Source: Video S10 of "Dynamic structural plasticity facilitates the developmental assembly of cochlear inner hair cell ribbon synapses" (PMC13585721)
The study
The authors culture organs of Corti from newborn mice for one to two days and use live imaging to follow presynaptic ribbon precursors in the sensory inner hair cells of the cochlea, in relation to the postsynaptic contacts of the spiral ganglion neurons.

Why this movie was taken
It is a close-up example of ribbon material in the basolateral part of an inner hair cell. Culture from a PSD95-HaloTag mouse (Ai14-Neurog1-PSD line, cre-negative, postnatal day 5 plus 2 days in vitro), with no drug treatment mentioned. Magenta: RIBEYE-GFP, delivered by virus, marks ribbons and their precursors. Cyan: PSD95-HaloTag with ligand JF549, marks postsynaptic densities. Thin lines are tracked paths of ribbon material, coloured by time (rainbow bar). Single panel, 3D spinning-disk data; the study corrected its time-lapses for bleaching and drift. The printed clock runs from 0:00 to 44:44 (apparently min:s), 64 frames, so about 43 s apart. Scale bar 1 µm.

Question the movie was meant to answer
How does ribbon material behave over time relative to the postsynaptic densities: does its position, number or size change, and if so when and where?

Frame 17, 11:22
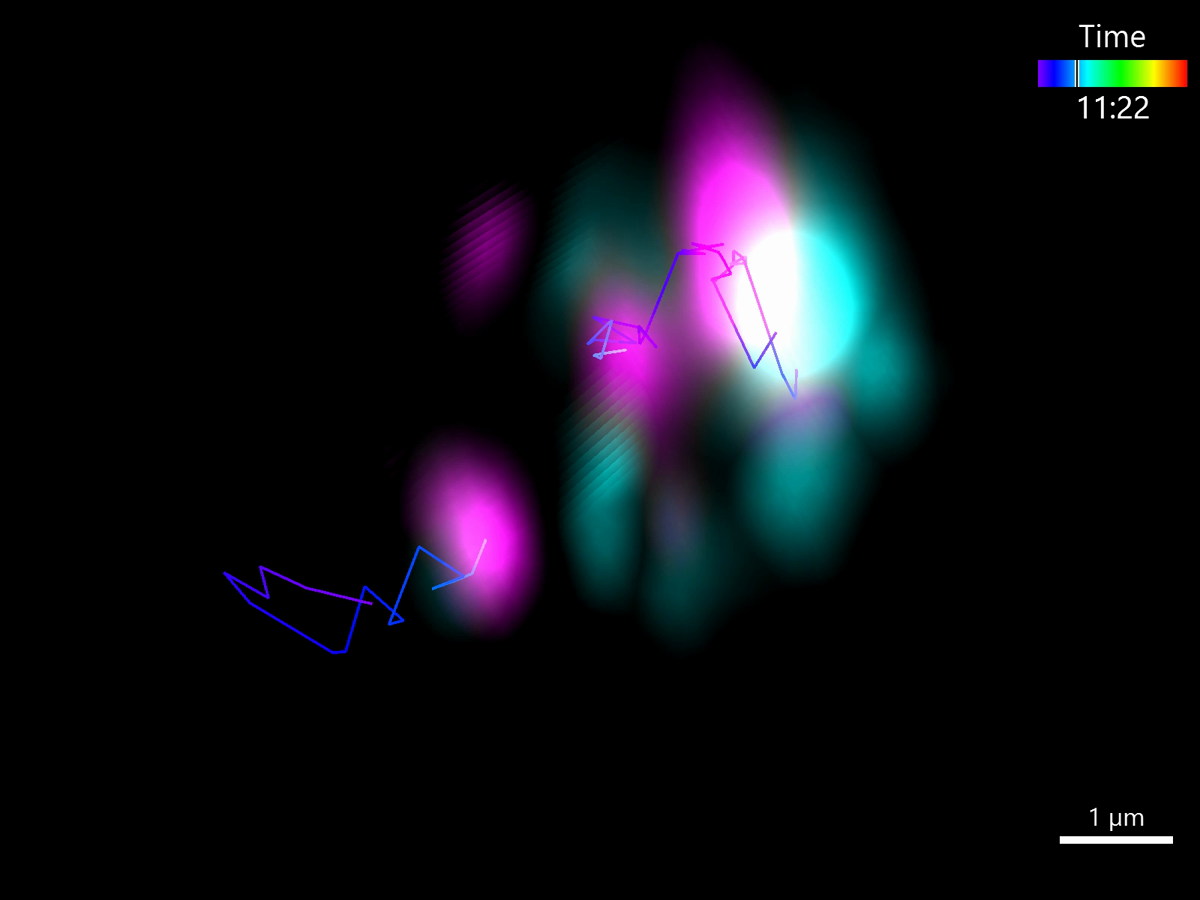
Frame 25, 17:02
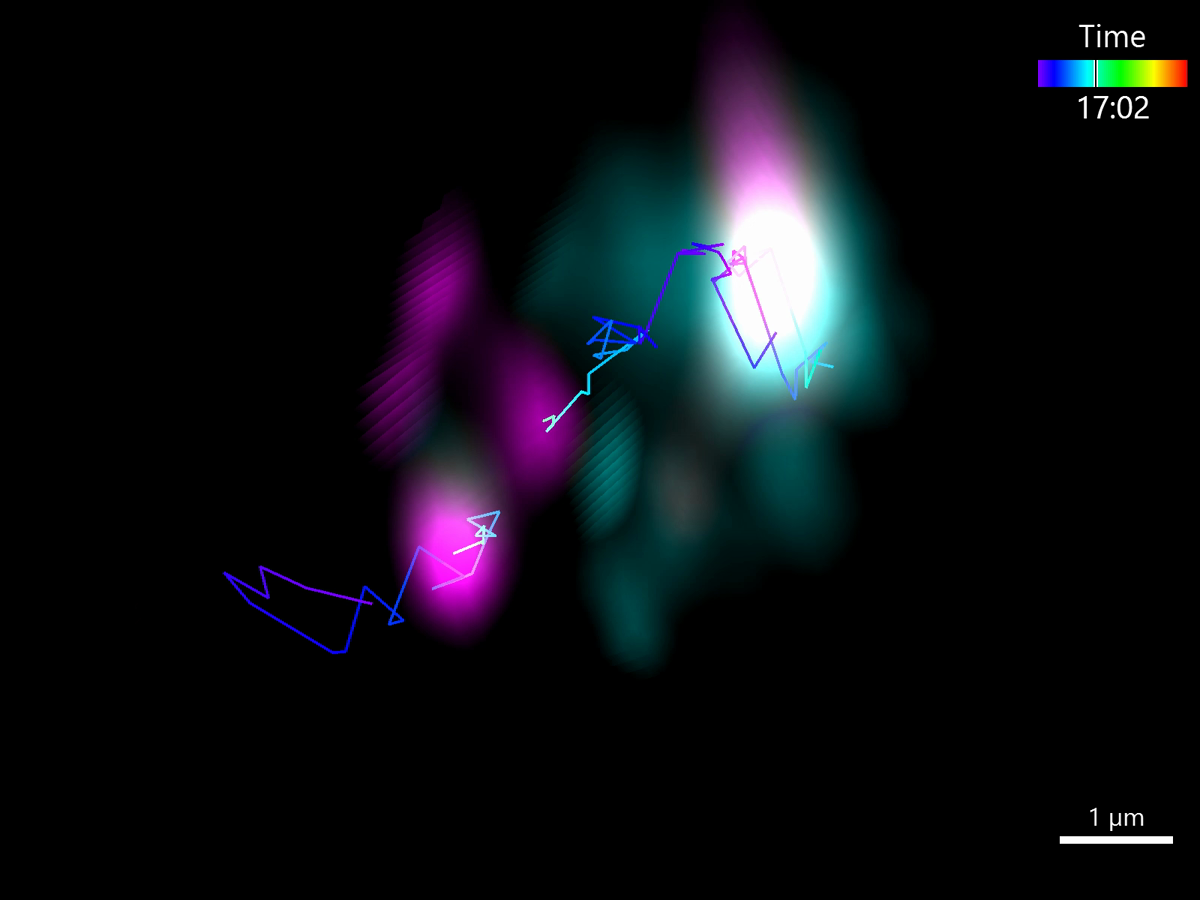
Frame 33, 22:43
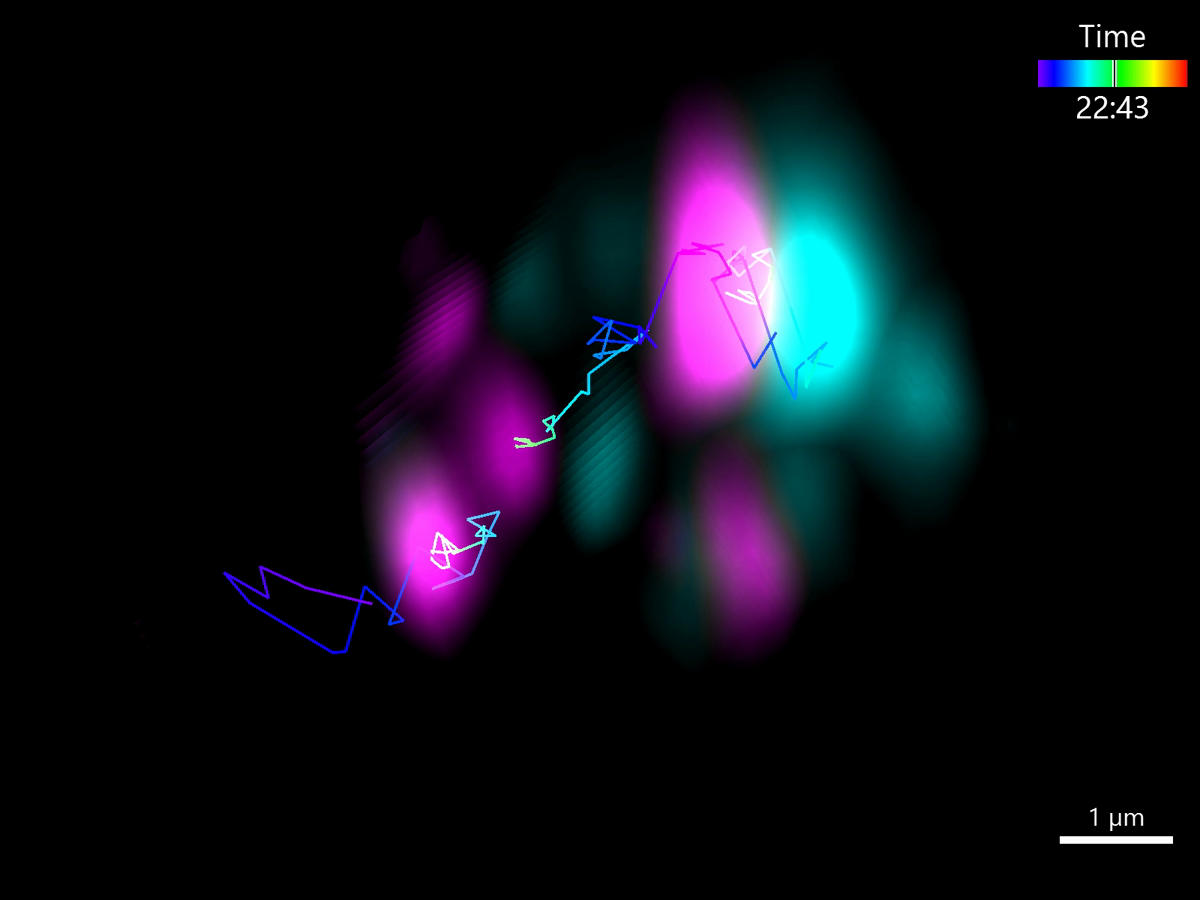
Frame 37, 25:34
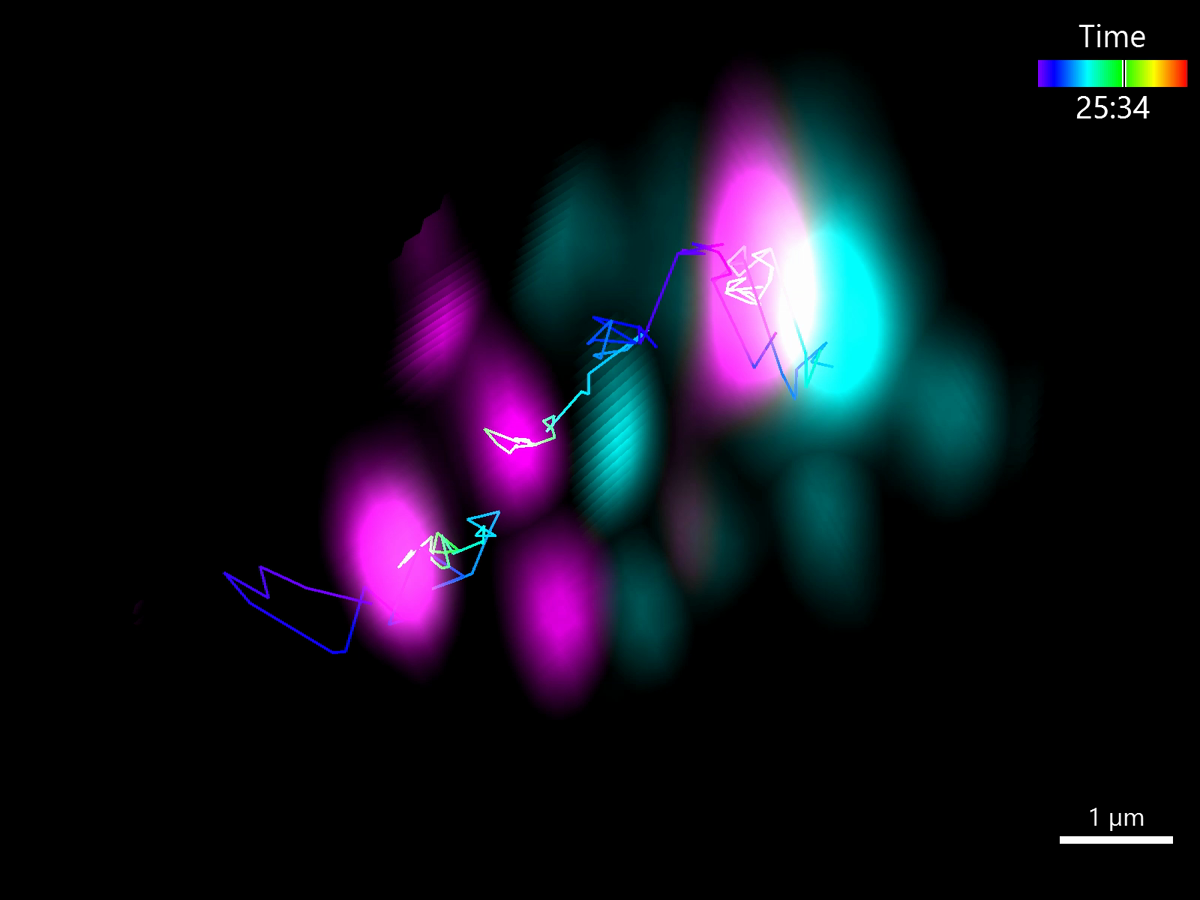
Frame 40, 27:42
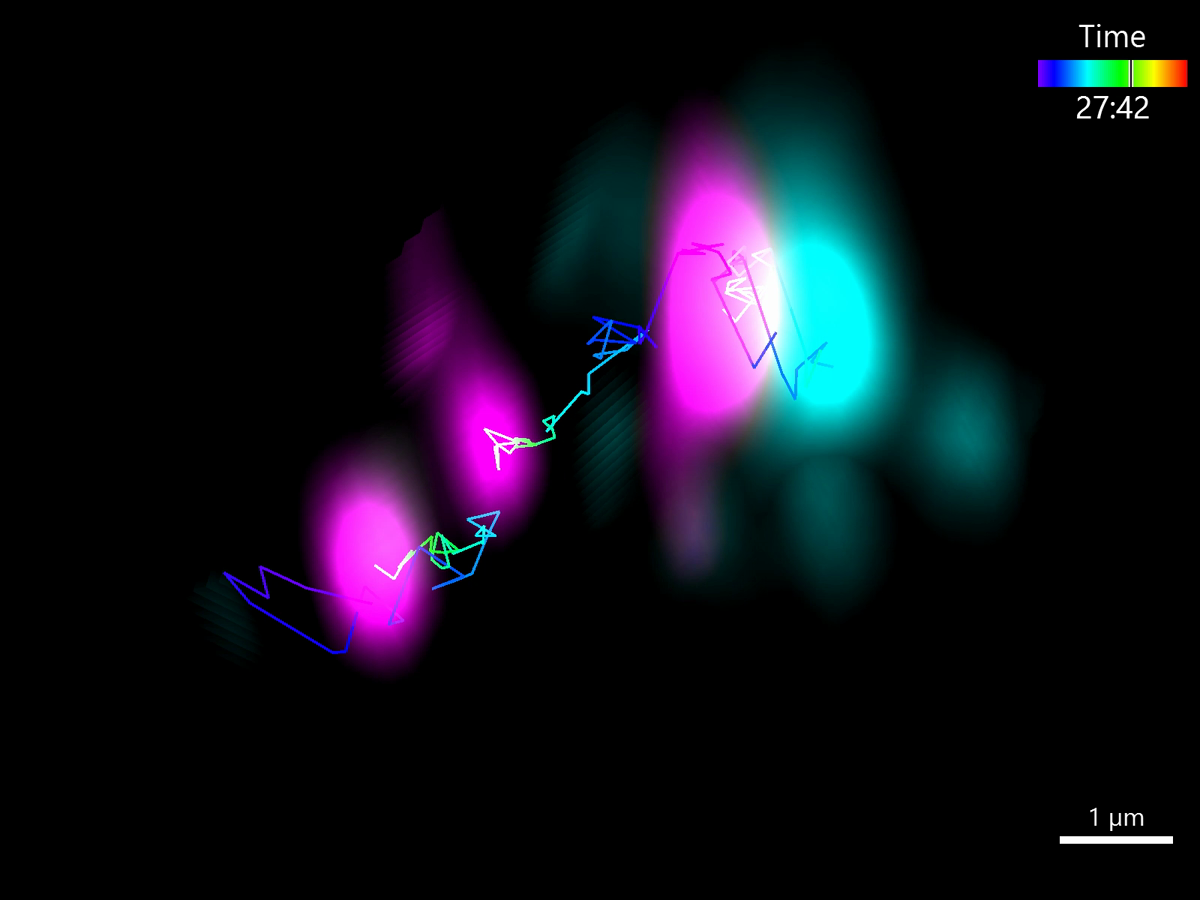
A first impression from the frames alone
A ribbon leaves one synaptic contact and joins ribbon material at a neighbouring contact. Seen: the second ribbon starts beside the large mass at the strong PSD95 cluster. It breaks away after 11:22, moves in bouts separated by stalls, and from 35:30 cannot be told apart from the precursor beside a weak PSD95 cluster, about 3 µm from its start. Neither the main ribbon nor the precursor makes this journey, so whole-field drift does not explain it. Established: immature ribbon precursors move, partly along microtubules, and ribbons become fewer and larger. Inference: material that had been beside one contact may be reassigned to another, so ribbon supply to neighbouring contacts would be shared or competitive rather than drawn only from a free precursor pool. It is not shown that the ribbon was ever anchored at the strong contact.

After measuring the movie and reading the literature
A ribbon fragment moves between two hair-cell contacts
In one event in a young mouse inner hair cell, a piece of synaptic ribbon splits from a large ribbon, moves about 2.5 µm in steps over half an hour and can no longer be separated from ribbon material at a neighbouring contact, which is the event the authors made this movie to show.

Inner hair cells assemble ribbon synapses from mobile RIBEYE precursors. The first reader saw one ribbon leave the mass at a strong PSD95 cluster and join material at a weaker neighbour.

Depth cannot be checked: only a rendered projection is available, without membrane, Bassoon or fibre label. Anchoring, true fusion and the separateness of the two synapses are therefore inferred.

Within that limit, the observation holds for this one event. A lobe on the main mass in frame 1 is a separate peak by frames 9-11, before the reader's 11:22. Its distance to the outer ribbon falls from 3.2 to 1.4 µm by frame 22, then stays at 1.2-1.5 µm for about 17 minutes (search guided by hand-read anchors). An anchor-free count finds two or more bodies in 29 of 29 frames 22-50 and one body in 14 of 14 frames 51-64. The merged area matches that of the touching pair at frames 43-45. The main ribbon jitters but does not follow the traveller, so drift is rejected.

Several measurements count against a simple reading. The bodies blended at frame 48 and separated again. A third body cut by the volume edge touches the outer ribbon at frames 50-51. The outer signal rises from about 36 to 46 units in a saturated display, so its source is unclear. The donor ribbon later separates from its PSD95 cluster in 12 of 12 frames 53-64, so failure of a contact in culture remains possible.

Among three other events, one shows transfer between contacts, without fusion (Videos 11 and 12). Video 7 shows a stable ribbon, Video 9 a split within one contact. Transfer with merger is thus seen once here.

The source paper says all this. The Video S10 legend describes translocation from a primary to a secondary active zone and fusion there. Results give about 25% of sites, fusion in about half, and 0.56-7.35 µm; the Figure 6 legend describes 23 traces and donor uncoupling; the Discussion argues for redistribution. Figure 6 itself could not be opened. The nearest other paper, a 2024 preprint, had proposed transfer to adjacent active zones as a hypothesis.

The observation is real but is the movie's stated message. Movement of material between contacts is supported in outline; competition and mechanism are untested. Nothing in the finding is left as new.

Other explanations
These are not mutually exclusive, so they do not sum to one.
1) Overlap in depth rather than fusion, about 0.12. For: projection, stretched spots, blending then separation at frames 48-49. Against: one body in 14/14 later frames.
2) Confusion with, or contribution from, the clipped third body at frames 46-53, about 0.1. For: it bridges to the outer ribbon at 50-51, and the signal gain. Against: the traveller is still seen on the opposite side at frame 50, and merged area matches the pair before the intruder.
3) Drift or registration error, below 0.02: main ribbon does not follow.
4) Movement among PSD95 fragments of one terminal, about 0.25. For: many PSD95 pieces, no fibre label in this cre-negative culture; Methods admit difficult assignment. Against: the authors assign a primary and a secondary AZ.
5) Release of ribbon material as a contact fails in culture; not excluded. For: donor ribbon separates from its PSD95 cluster; the paper states that culture amplifies SGN loss. Against: the split at 5:41-7:06 precedes the separation by many minutes.

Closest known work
Nearest: PMC13585721 (source, opened): same event, same interpretation; nothing of the finding is left as new.
PMC11042220 (2024 preprint, opened): fusion and fission in mouse inner hair cells, and speculation that detached ribbons are trafficked to adjacent active zones; differs in giving that only as a hypothesis.
PMC12286606 (zebrafish, opened): precursors move and fuse on microtubules; mentions that ribbons in mouse may detach and fuse at nearby active zones.
PMC5547071 (zebrafish, opened): RIBEYE exchange between ribbons takes hours through the cytoplasm; small puncta rarely merge with larger ribbons.
PMC10998851 (noise, opened): ribbon unanchoring and movement; no transfer to a neighbour in the passages read.

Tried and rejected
Nearest-peak trackers lost the traveller at frame 19; in a check the later positions jumped to the main ribbon and were discarded. Tracking of the weak PSD95 patch locked onto drawn track lines late in the movie, so late distances are not used. The dip measure alone was rejected as proof of merger because it failed at frame 48; it was replaced by the body count, which at frames 12-21 can include traveller pieces cut by the box edge and is used only from frame 22. Signal conservation could not be tested (saturation, bleach correction, clipped body). Drift was tested and rejected.

